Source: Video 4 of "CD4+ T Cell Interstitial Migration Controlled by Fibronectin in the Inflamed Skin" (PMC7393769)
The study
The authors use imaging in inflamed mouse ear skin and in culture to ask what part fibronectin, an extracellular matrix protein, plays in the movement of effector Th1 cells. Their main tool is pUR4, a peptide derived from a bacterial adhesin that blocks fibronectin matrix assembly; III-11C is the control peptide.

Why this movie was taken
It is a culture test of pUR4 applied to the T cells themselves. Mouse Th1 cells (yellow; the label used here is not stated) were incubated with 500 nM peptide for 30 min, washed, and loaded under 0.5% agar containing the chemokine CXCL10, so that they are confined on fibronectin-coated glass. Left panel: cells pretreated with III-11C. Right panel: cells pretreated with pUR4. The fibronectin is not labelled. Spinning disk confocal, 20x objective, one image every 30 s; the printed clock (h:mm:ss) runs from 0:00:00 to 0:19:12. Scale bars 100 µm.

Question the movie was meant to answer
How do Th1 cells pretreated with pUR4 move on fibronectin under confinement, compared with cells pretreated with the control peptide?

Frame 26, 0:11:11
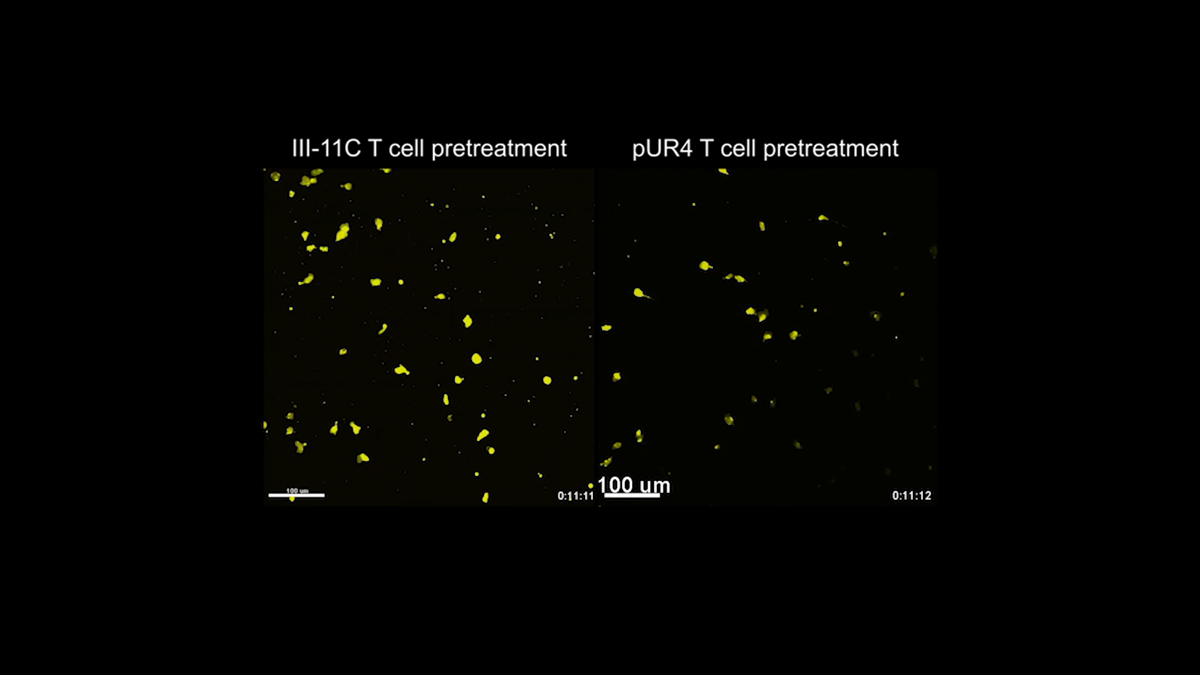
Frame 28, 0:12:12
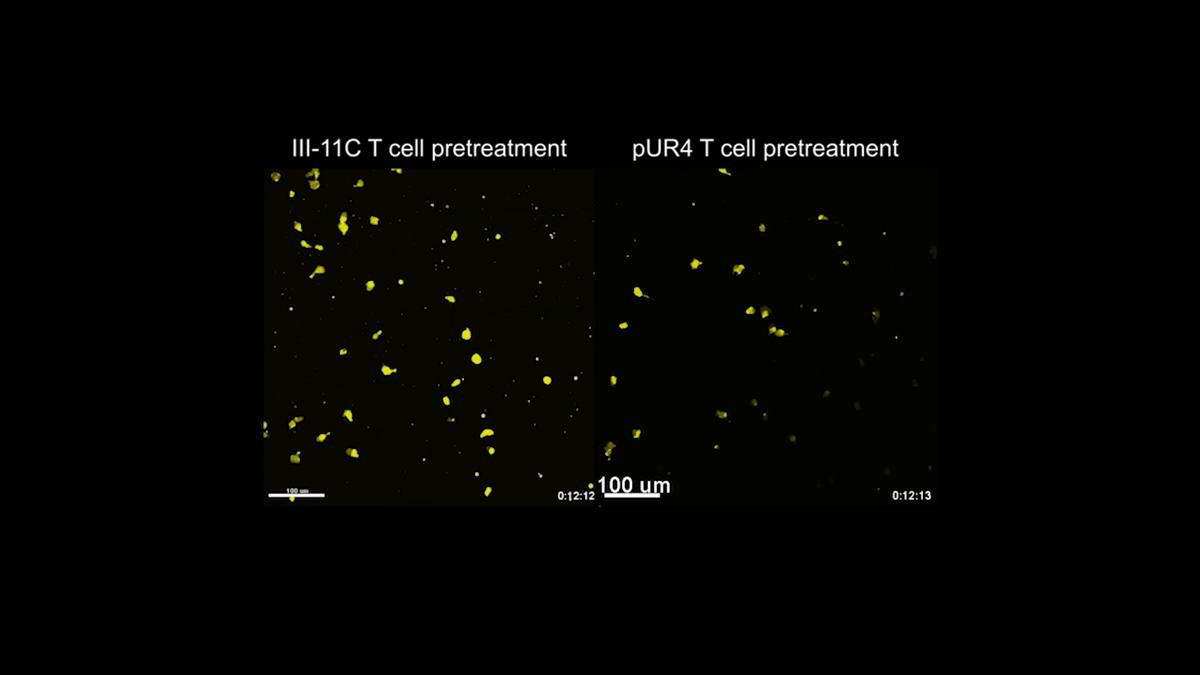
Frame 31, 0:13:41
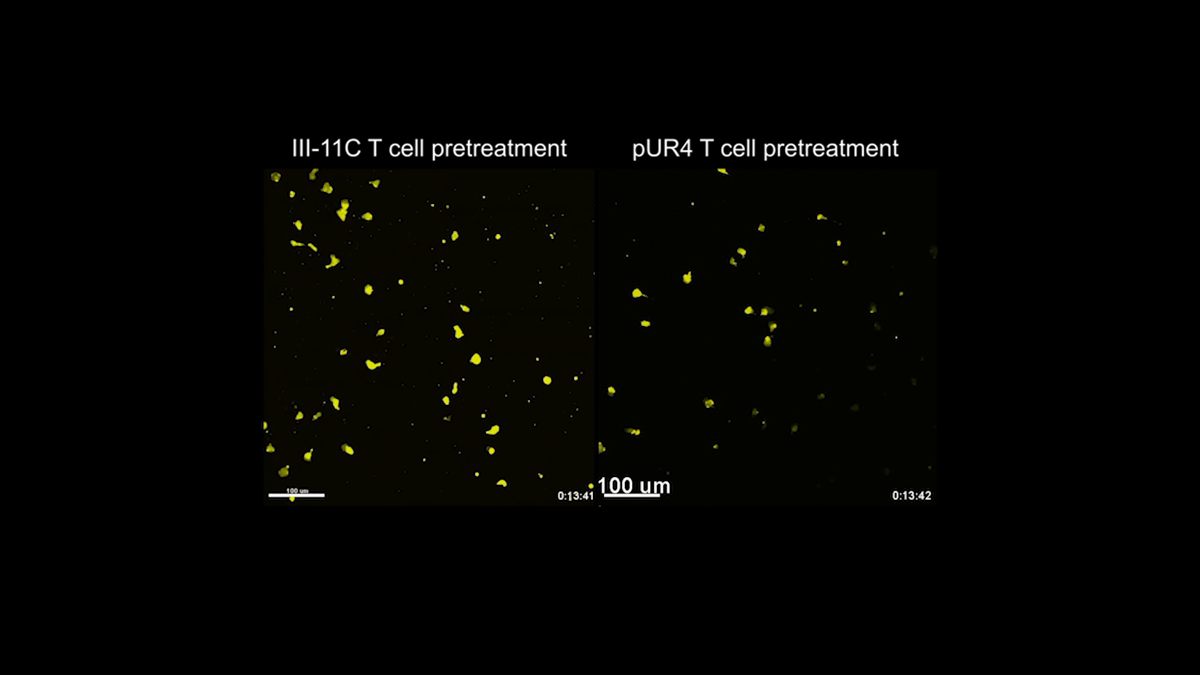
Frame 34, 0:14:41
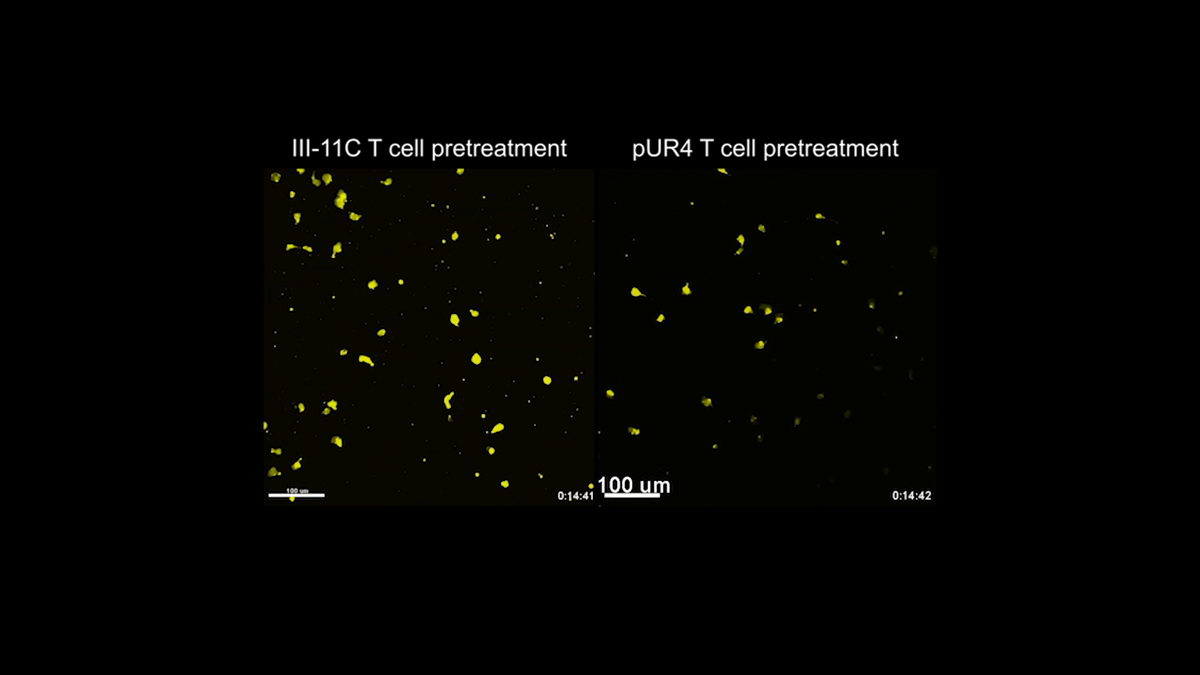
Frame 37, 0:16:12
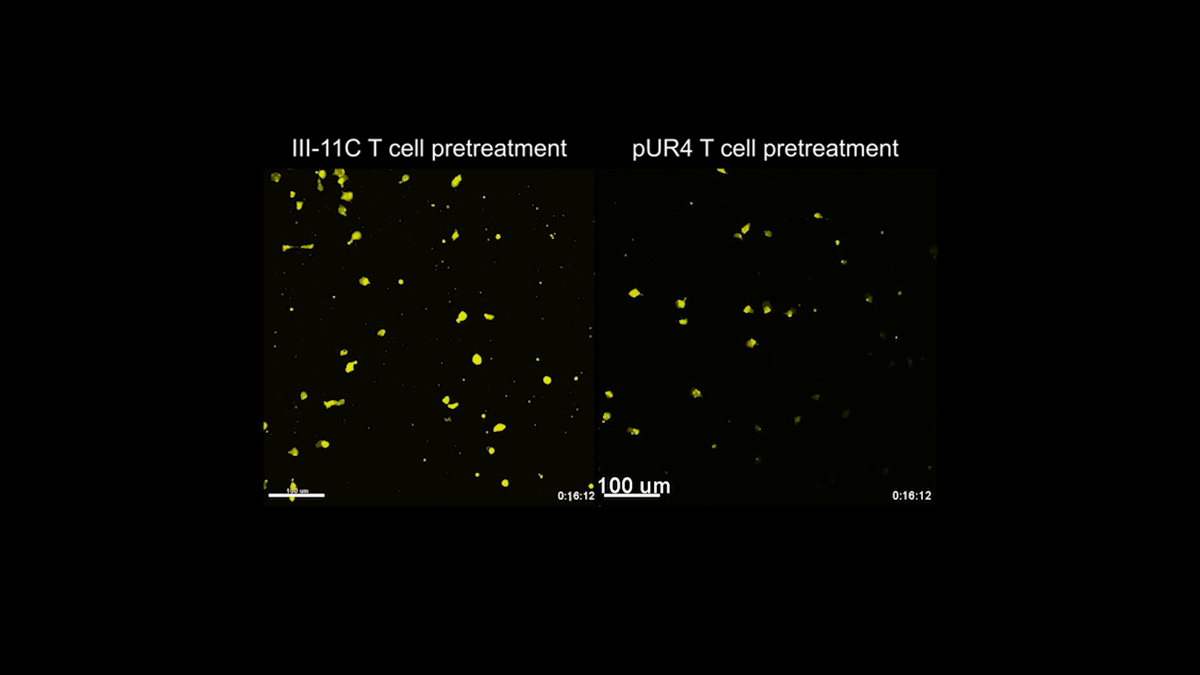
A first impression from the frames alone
Two control T cells pull apart on a strand, with separation slowing and no visible recoil. Seen: two small cells move in opposite directions along one axis, joined by a thinning strand. They measure about 58 µm end to end at 0:16:12, 71 µm at 0:17:42 and 78 µm at 0:19:12. Separation therefore slows from roughly 9 to 5 µm/min while the middle of the strand fades. Neither cell springs back or accelerates. Established: T cells can be joined by a midbody bridge after division or by membrane tethers formed after contact. Inference: the slowing suggests the strand still carries load after it becomes too faint to see, and that the load holds both cells on one straight axis. The pair looks like one that sat together from the first frame, which favours sister cells, but passage through the cluster leaves identity uncertain.

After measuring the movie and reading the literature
Joined T-cell pair crawls apart, stretching a strand
In one movie, one pair of small T cells that stay close for most of the recording crawls apart at a roughly steady speed and draws out a thin strand that fades from view; they may be sister cells finishing division, but nothing measured shows that the strand was holding them back.

The question is whether two control Th1 cells pull apart on a shared strand, and whether that strand bears load. What follows concerns one pair in one panel of one movie. No division, nucleus or midbody is labelled, so what the pair is cannot be tested here.

The strand is real. In 3 of 10 frames (38-40) its weakest point exceeds all 158 measurements made between other neighbouring bodies in the same panel, at gaps of 18-29 µm. Before that, continuity is likely but not shown; after it, the strand is not demonstrable. Tip-to-tip length reaches 73 µm at the end.

The reader's mechanical claim does not hold. Tip-to-tip rates do fall from 8 to 5 µm/min if the series is cut at frame 40, but not if cut at 39 (5.1, then 5.8); the quadratic term is 0.06 ± 0.22, and centroids separate at 7.8 then 7.4 µm/min. The "slowing" is essentially one flat 30 s step. The cells go on separating after the strand is lost to view, which gives no sign of restraint. The axis turns by almost 30° before the last five frames, and late separation comes mostly from the left cell. Absence of recoil says little at 30 s.

The pair lies together in frames 3-15 and again in 24-32, with a cluster between, where identity is unresolved. In its own panel this is unusual. Elsewhere it is not: a pair in Video 5 touches for about 23 frames and parts with no visible strand, and two slow cells in the pUR4 panel stay close over frames 25-43. Both fields hold slower cells. Size does not help either: 21% of random pairs also add up to one large cell. A faint mid-strand bead and a knob left on one side suggest a midbody, weakly.

Late cytokinesis remains the best single reading, about 50%, mainly because thin fibres between cultured CD4+ T cells were nearly always tubulin-rich division bridges. A membrane tether between unrelated cells is close behind, about 35%. Video 5 also has a cell on a long strand fixed to a fragment, which bends and re-straightens, so a visible strand need not be taut.

The source paper's passages on this assay and Figure 4 do not mention or plot the event (S2 and S3 in 37, 13). The nearest known work is PMC3954838; bridge rupture by traction on fibronectin is known in fibroblasts. What is left as new is a length-time record of one unlabelled strand, of modest interest. Tubulin and midbody labels with faster imaging would decide.

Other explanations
1. Membrane tether (nanotube) drawn out between non-sister cells that had been in contact (dislodgement): 0.35. For: this geometry is described; the cells pass through a cluster in f16-23; unrelated-looking pairs elsewhere stay together as long. Against: this pair was already together at the start and after the cluster; the bridge-like bead. Not separable without tubulin label, as PMC3954838 itself notes.
2. Two independent tails that happen to face each other, no continuous strand: 0.10. For: both bodies taper; lowest on-axis signal is at null level in 7 of 10 frames. Against: 3 of 10 frames exceed all 158 null pair-frames.
3. One elongated or dying cell, or a cell dragging a fragment, as in Video 5: 0.03. Against: both bodies change shape and are of similar size, though the right one hardly advances after f36.
4. Compression or display artefact: 0.02. Sharpening makes dark halos, which hide a bridge; none of 158 null pair-frames shows a false one.
Mechanics rival: steady crawling with no detectable load fits the data at least as well as a loaded strand.

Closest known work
Nearest: PMC3954838 (opened): mouse CD4+ T cells imaged every 30 s in cytokinesis. Same: thin fibrous strand between sister T cells; one daughter may stay anchored while the other moves away. Differs: anti-CD3/CD28 activation arrays, no agar; in the part read no bridge length against time. It warns that nanotubes look alike and uses tubulin to tell them apart. Left as new here: only a length-time record of one unlabelled strand on fibronectin under agar.
PMC5823655 (opened): fibroblasts on fibronectin rupture their bridge by migration traction. Differs: fibroblasts kept in suspension, over hours.
PMC9730121 (opened): review; bridges carry nN forces; HeLa daughters stop moving apart about 10 min before abscission. No such pause is seen here; recoil faster than 30 s would be missed.
PMC5788888 (opened): review of nanotubes formed by dislodgement; cites T-cell nanotubes (Sowinski 2008, not opened).

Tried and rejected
Checks used wrong crops (letterboxed frame); blank images discarded. Slowing: tested with tips, centroids, four thresholds, two cut points and quadratic fits; threshold 180 fails after f39. Size as evidence for sisters: dropped after the random-pair null (21%). Companionship as unique: dropped after the Video 5 and pUR4-panel pairs. Continuity in f34-37: not claimed after the null test. Bleaching: not in stationary cells. The elongated-object search finds this pair in Video 4 but is swamped by compression background in Video 5, so Video 5 was judged by eye and by close-ups. Scale-bar and text objects in the pair search were ignored.

